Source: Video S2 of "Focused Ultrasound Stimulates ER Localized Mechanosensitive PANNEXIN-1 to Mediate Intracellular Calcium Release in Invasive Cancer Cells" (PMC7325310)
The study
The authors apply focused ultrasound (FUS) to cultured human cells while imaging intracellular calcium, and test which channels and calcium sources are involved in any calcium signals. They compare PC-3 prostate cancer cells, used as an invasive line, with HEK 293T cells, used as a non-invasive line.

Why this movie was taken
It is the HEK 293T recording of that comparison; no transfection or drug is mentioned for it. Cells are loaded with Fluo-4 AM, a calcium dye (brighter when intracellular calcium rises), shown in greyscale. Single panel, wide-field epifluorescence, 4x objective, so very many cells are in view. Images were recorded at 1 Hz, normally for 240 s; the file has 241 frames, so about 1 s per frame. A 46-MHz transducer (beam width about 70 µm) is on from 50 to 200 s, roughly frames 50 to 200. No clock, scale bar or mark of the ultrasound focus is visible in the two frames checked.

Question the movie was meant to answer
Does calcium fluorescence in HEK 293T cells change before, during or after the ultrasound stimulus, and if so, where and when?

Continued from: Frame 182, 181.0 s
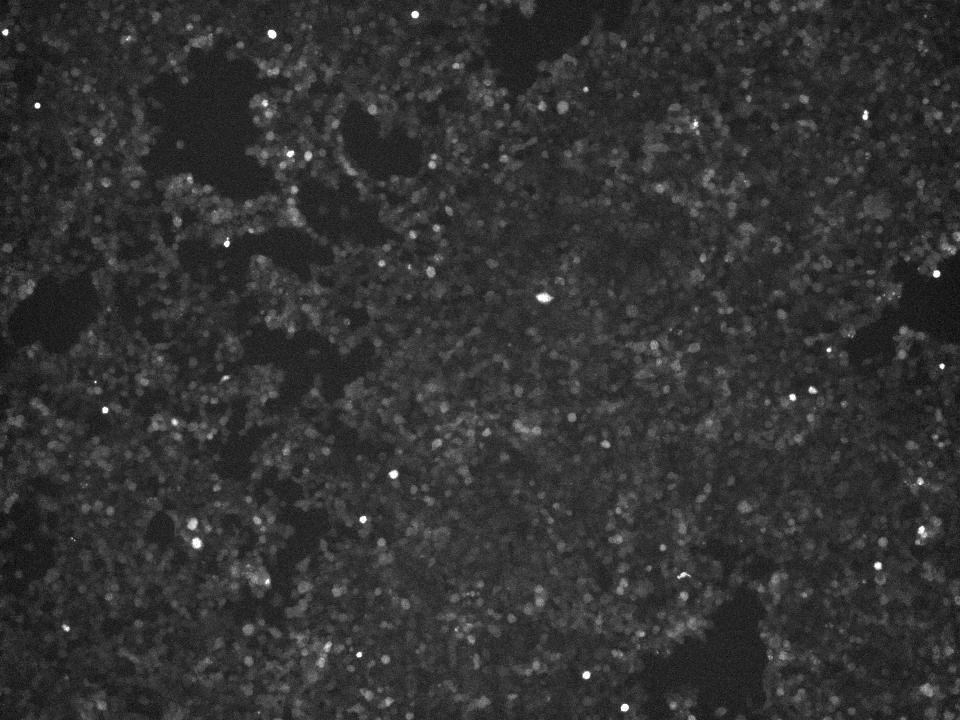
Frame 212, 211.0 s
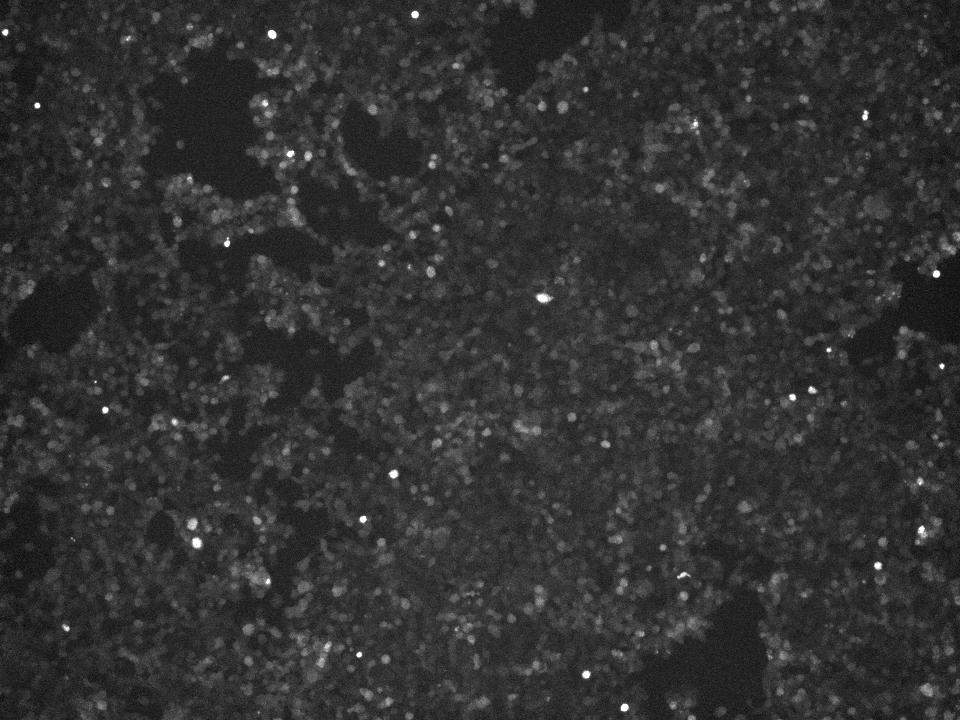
The HEK 293T sheet gives no coordinated calcium response through the end of stimulation or the first 12 s after it. The force does end visibly: at about 199 s several bright bodies that had been held outward spring part of the way back toward the central sheet, within one to a few seconds. This elastic recoil, matching their outward step at onset, marks the flow stopping after about 150 s. Over the same seconds nearly all cells keep the same Fluo-4 contrast, so there is no visible off-response to the loss of steady force, flow or warmth.

One cell in the central part of the sheet does signal. It brightens by about 30% within a few seconds near 190 s, holds until about 205 s and then declines. It may lie close to the beam axis, but it rises some 140 s after onset and stays alone, so chance spontaneous firing is as likely as a late response.

The absence of a dip matters too. If ultrasound had been holding calcium slightly raised across a patch, the pumps should bring it down within seconds to tens of seconds once influx stopped, yet no patch dims. That argues against a sizeable hidden plateau, though not a very small one.

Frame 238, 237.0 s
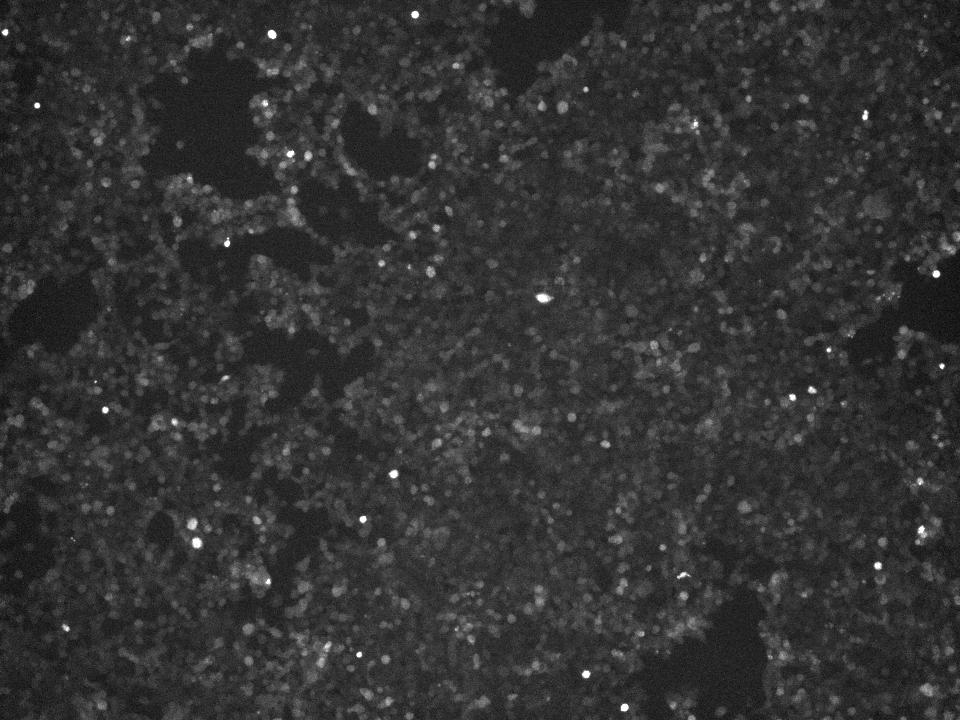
The HEK 293T sheet shows no delayed response up to about 38 s after the flow stopped. From 211 to 237 s nearly all cells keep the same Fluo-4 contrast, no cluster brightens or dims, no wave crosses the sheet, and the cells stay attached around unchanged gaps. The central cell that had risen just before switch-off returns close to its resting level by about 220 s, and a few others rise alone, again without recruiting neighbours. Isolated events thus occur before, during and after stimulation. The displaced bodies recoil only a little further and do not fully return, so their weak attachments were partly stretched or re-formed in place.

In other work, HEK 293T cells pushed by cavitation bubbles seldom raise calcium unless beads bound to their integrins improve the mechanical grip; they then release ATP, which opens P2X channels (PMC8058710). Coupling of force to the cell, channel number, messenger release and ATP receptors are therefore all possible weak points here, and this recording tests none of them.

Across the movie, then, the attached sheet shows no coordinated calcium change before, during or after ultrasound. Attributing that to the cells themselves still requires a marked focus and a calibrated force at their surface.

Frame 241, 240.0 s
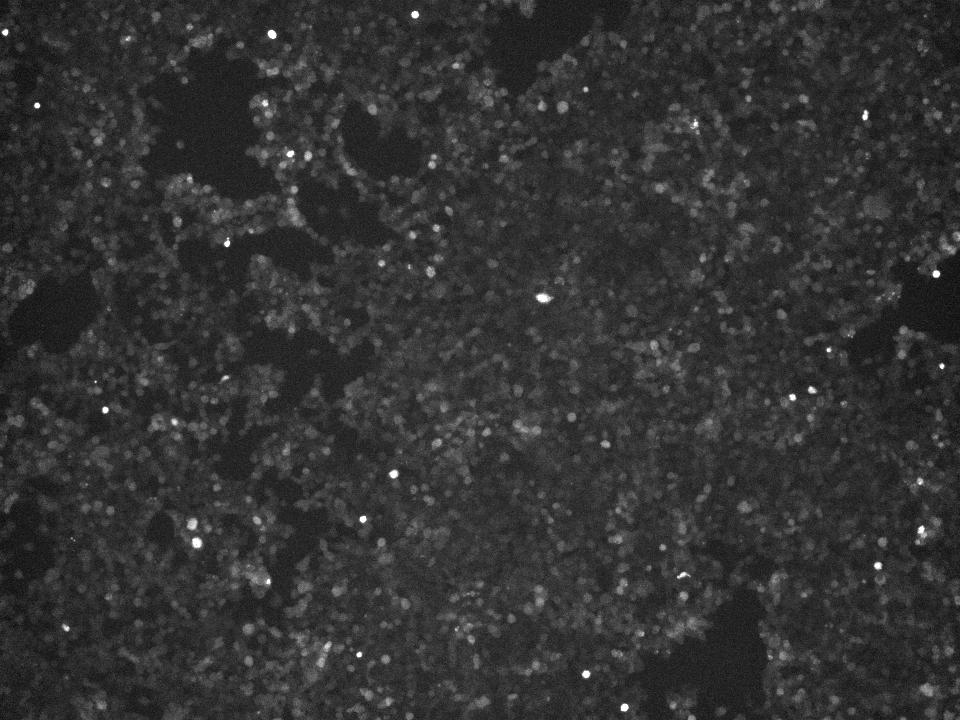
The HEK 293T sheet ends the recording still at calcium rest, about 40 s after the flow stopped. From 237 to 240 s the cells keep the same Fluo-4 contrast, no cluster or wave appears, and the sheet stays attached around unchanged gaps. Over the whole recording the cells lose only a few percent of their signal, gradually and without a step of their own at onset or offset, as bleaching or slow dye loss would produce. The pumps are probably still balancing calcium leak, as they appeared to do before the stimulus.

Stimulation acted on the dish in view, pushing loose bodies outward and sweeping one away, yet no group of attached cells answered. In other work, HEK 293T cells given extra Piezo1 responded to ultrasound-driven flow about six times as often as cells lacking Piezo1, roughly 30% against 5% (PMC7804118), so scarce force-gated channels remain a plausible reason for the silence. It is untested here, and the force at the cell surface is not known.

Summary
HEK 293T cells keep cytosolic calcium low by pumping it out and into the ER; Fluo-4 would brighten if membrane channels or ER release channels opened enough to outpace those pumps. From 0 to 48 s the sheet stayed at calcium rest as a population, with only a few isolated cells rising and falling alone. At 49 s flow began: loose bright bodies stepped outward from the central part of the sheet, and out-of-focus haze fell by 5%, then 8% by 50 s, over cells and cell-free gaps alike. One loose body broke free after 51 s and was carried out of the field by 56 s; others stayed tethered and displaced until about 199 s, when several partly sprang back. Through these 150 s no beam-sized cluster brightened and no wave passed, and up to 240 s there was no rebound or dip. Attached cells held their places around unchanged gaps, with no sign of widespread membrane rupture. Leak and clearance were therefore probably balanced in nearly all cells, although pump activity and store content were not measured.

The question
No coordinated calcium change is visible before, during or after ultrasound. Single-cell changes do occur: among about 2,300 cells, clear rises (more than about 12%) appear at roughly six per minute both before and during the stimulus, scattered without clustering round the apparent beam axis, so they look spontaneous. Examples are a cell near the field edge that starts to rise at 43 s and peaks near 61 s, one that fires at about 125 and 172 s, and one central cell that rises at 190 s. The brief field-wide dimming at onset is not a calcium fall, because the gaps dim too. By one fixed criterion (a rise above 15% during stimulation) about 0.6% of these cells respond, against about 88% in the companion PC-3 recording, so such imaging readily detects a real response. Smaller or sub-second events could still escape. The movie does not show why the cells are quiet: the focus is unmarked and the force at the cells is unknown.

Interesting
First, loose bodies move outward at 49 s and several recoil at 199 s. This fits acoustic streaming from a beam near the middle of the field, so fluid force probably reached the sheet. Confidence in the timing is high, in the exact axis low; tracer beads and a sham transducer would test it.

Second, nearly all compact bright bodies stayed bright for 240 s. Cells with torn membranes should lose Fluo-4, so some may be intact, rounded cells with raised calcium or concentrated dye; others could be debris. One small body faded, then re-brightened at about 90 s, as a cell with repeated calcium rises would. I am confident of the persistence, not the identity. Propidium iodide, annexin V and a ratiometric calcium dye would help.

Third, single cells fire without recruiting their neighbours. Either too little messenger is released or neighbours do not sense it. Confidence in the isolation is good, in the cause low; adding ATP, or blocking its receptors, would separate these. In a companion recording of HEK cells given wild-type PANX1, about 8% respond and most densely near the centre, which makes messenger release worth testing.

